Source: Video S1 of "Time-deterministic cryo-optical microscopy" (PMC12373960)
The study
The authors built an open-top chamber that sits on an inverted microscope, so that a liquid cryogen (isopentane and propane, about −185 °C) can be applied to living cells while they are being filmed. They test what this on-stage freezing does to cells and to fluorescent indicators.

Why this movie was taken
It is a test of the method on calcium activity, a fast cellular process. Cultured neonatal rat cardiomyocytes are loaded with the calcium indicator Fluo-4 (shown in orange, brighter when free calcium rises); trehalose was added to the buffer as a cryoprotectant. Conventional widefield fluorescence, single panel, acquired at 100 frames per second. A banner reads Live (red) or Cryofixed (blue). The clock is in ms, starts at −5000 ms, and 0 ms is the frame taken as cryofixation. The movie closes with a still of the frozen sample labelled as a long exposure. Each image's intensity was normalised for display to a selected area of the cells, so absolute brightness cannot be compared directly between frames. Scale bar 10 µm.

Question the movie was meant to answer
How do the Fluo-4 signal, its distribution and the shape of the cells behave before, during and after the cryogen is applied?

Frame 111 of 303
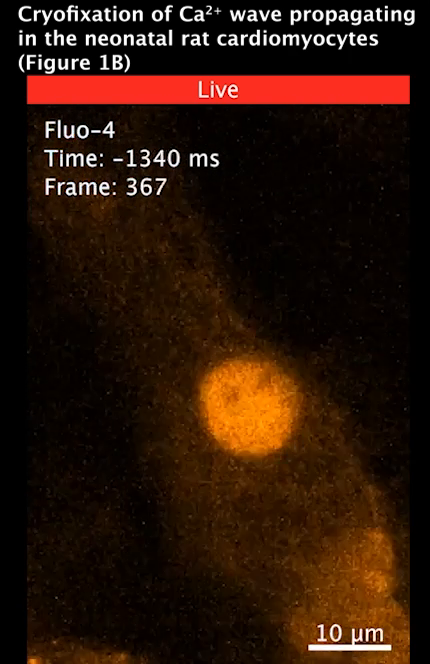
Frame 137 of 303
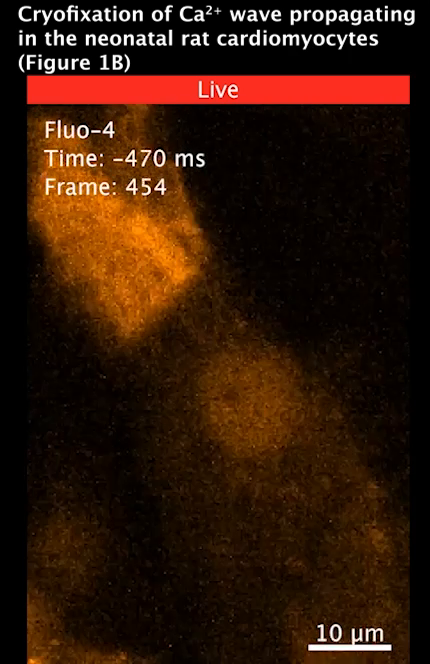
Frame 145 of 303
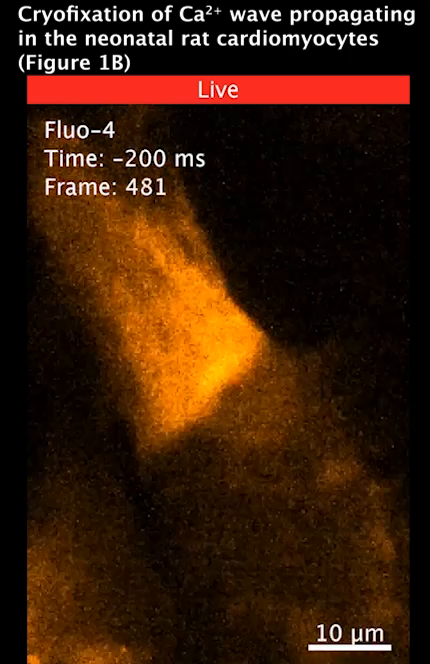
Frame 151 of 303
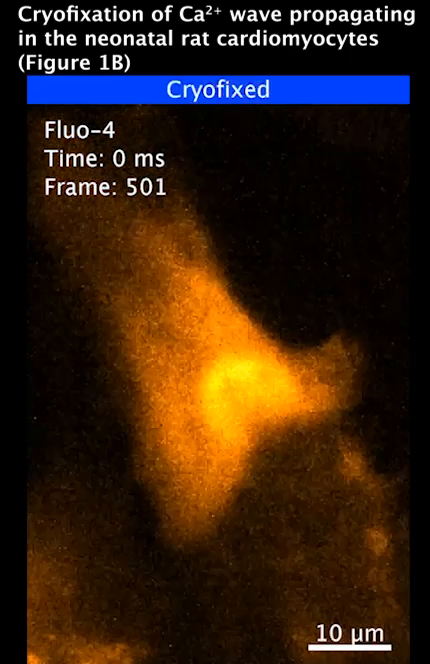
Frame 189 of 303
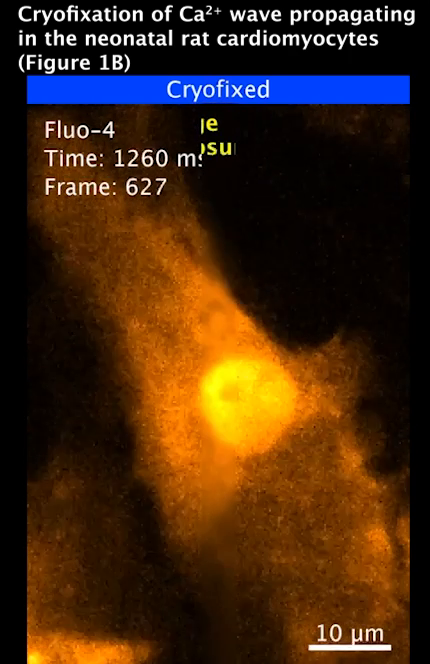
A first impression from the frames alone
Unactivated cytoplasm keeps brightening after the wave front has stopped: a dye effect, or calcium released by cold itself?. Seen: the front on both flanks is still by about 60 ms, yet Fluo-4 ahead of it rises from about a fifth to nearly half of the activated level, levelling off near 470 ms. The rise is broad, near and far from the front, while the neighbour across the gap changes little. Known: rapid cooling makes cardiac sarcoplasmic reticulum release calcium (rapid cooling contracture). Inference: cold could open ryanodine receptors everywhere, needing no relay, and mainly brighten regions with full stores. That would explain why the activated zone, with emptied stores, gains least. Higher emission from calcium-poor Fluo-4 in the cold, solute concentration and normalisation are serious rivals. If release contributes, the frozen image overstates resting calcium.

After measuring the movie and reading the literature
Frozen resting heart cells look falsely calcium-rich
In a heart cell frozen halfway through a calcium wave, the part the wave had not reached ended two to three times brighter relative to the activated part than it was in life; the authors already plot this effect, and its apparent slow growth on screen probably comes from how each frame was rescaled.

The cause is untested: the movies and paper show no store-depleted cells, no calcium-free Fluo-4 counts and no raw frames. What can be checked is the observation.

In this one frozen cell, cytoplasm the wave had not reached gains on the activated part. Over the field, 101 of 104 low-activation tiles gain more than 1.3 times the median activated tile and 69 more than twice, against 3 and 0 of 85 activated tiles. Four patches rise from 0.19-0.25 to 0.40-0.57 of activated cytoplasm, together, in two steps ending near 430 ms. Tiles share one cell and are not replicates.

Two points need correcting. The continuing rise is established only in normalised units: each frozen frame was divided by the mean of one area, and pixel noise suggests that raw light jumps and then fades in both zones. That proxy is rough and not smooth. And the quiet neighbour was at the peak of its own transient, so it is not a resting control.

Other movies give uneven support. S4 shows the jump clearly. S2 shows it in 19 of 19 low tiles, but with a 70 ms gap in which the wave may have moved, and some activated tiles rise as well. S6 separates poorly, 29 of 53 low against 21 of 58 high tiles. A bottom-edge object in S1, at its transient peak, also doubled.

The paper already plots the effect. In Figure S7 low-calcium cytoplasm rises about 4.7-fold and is 3.4-fold at 300 ms; high-calcium cytoplasm rises 2-fold and returns to 1.1-fold (13 and 10 cells). Both fall while their ratio grows. The text discusses nucleus against cytoplasm; Figures 1c and S8 rescale each profile, hiding a raised floor.

I favour calcium-poor dye brightening in the cold (about 70%). By analogy, freezing raises the low-calcium floor of YC3.60 in plain buffer, where no stores exist. Against it, Fluo-4's own titration shape is unchanged, unless scaling hides the floor, and this cell changes more slowly than the Figure S7 averages. Store release on cooling is known in ferret muscle over 3 s. Here roughly 3-fold appears within 10 ms, and a thermocouple reaches about -190 C almost at once, leaving little time. A small early release is not excluded.

What remains beyond the paper is a caution: in this cell, and in the S7 averages, resting fluorescence read against an activated region in a frozen image is overstated two- to three-fold. Interest is low.

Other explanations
(a) Cold-triggered calcium release from stores before solidification, about 10%. For: cooling to 3 C frees about 45% of stored calcium in ferret muscle (PMC3337403); a uniform 0.3 of wave amplitude fits partial release. Against: that cooling took 3 s, whereas S7 shows about 3x within 10 ms; the slow second rise falls after the front stopped. An early contribution is untested and not excluded.
(b) Normalisation alone, below 5% for the size of the effect: one scalar per frame cannot change a ratio between regions. It probably does create the continuing rise on screen.
(c) Autofluorescence or trapped dye, about 10%: proposed by the authors; gain scaling with wave amplitude favours cytosolic dye, but cell thickness could mimic it.
(d) Calcium shifting between cell buffers and dye, pH or solute concentration during cooling, about 5%.
(e) Scattered light or blur: the dark gap rose only from 10 to 12 units, so minor away from the front; the 2.5-3x right at the front may be partly blur.

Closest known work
Nearest: PMC12373960 (source, opened), which plots the same differential rise in Fig. S7. Left over: its appearance as a growing signal in Video S1 through normalisation, and the consequence for reading resting calcium, which the passages I read do not state. PMC3337403 (passages opened): store calcium release on cooling from 24 to 3 C in 3 s, skinned ferret muscle; no freezing. PMC5072694 (passages opened): says Fluo-4 fluorescence depends strongly on temperature, but measures pressure at room temperature. PMC6911106 (opening seen only): on-stage cryofixation, no indicator result seen. Three searches on dyes and freezing found nothing closer.

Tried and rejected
Noise or patch choice: rejected, 101 of 104 low tiles against 3 of 85 high tiles. Normalisation as the whole effect: rejected, because ratios change. Spread from the arrested front: rejected for the broad rise (distant patches rise together), not for the zone next to it. Neighbour as resting control: rejected. A universal low/high rule: not supported, S6 separates weakly and the bottom-edge object breaks it. My earlier S2 and S4 baselines spanned a moving front or the UV flash; both were re-examined frame by frame. S5 low patches discarded for bad background.

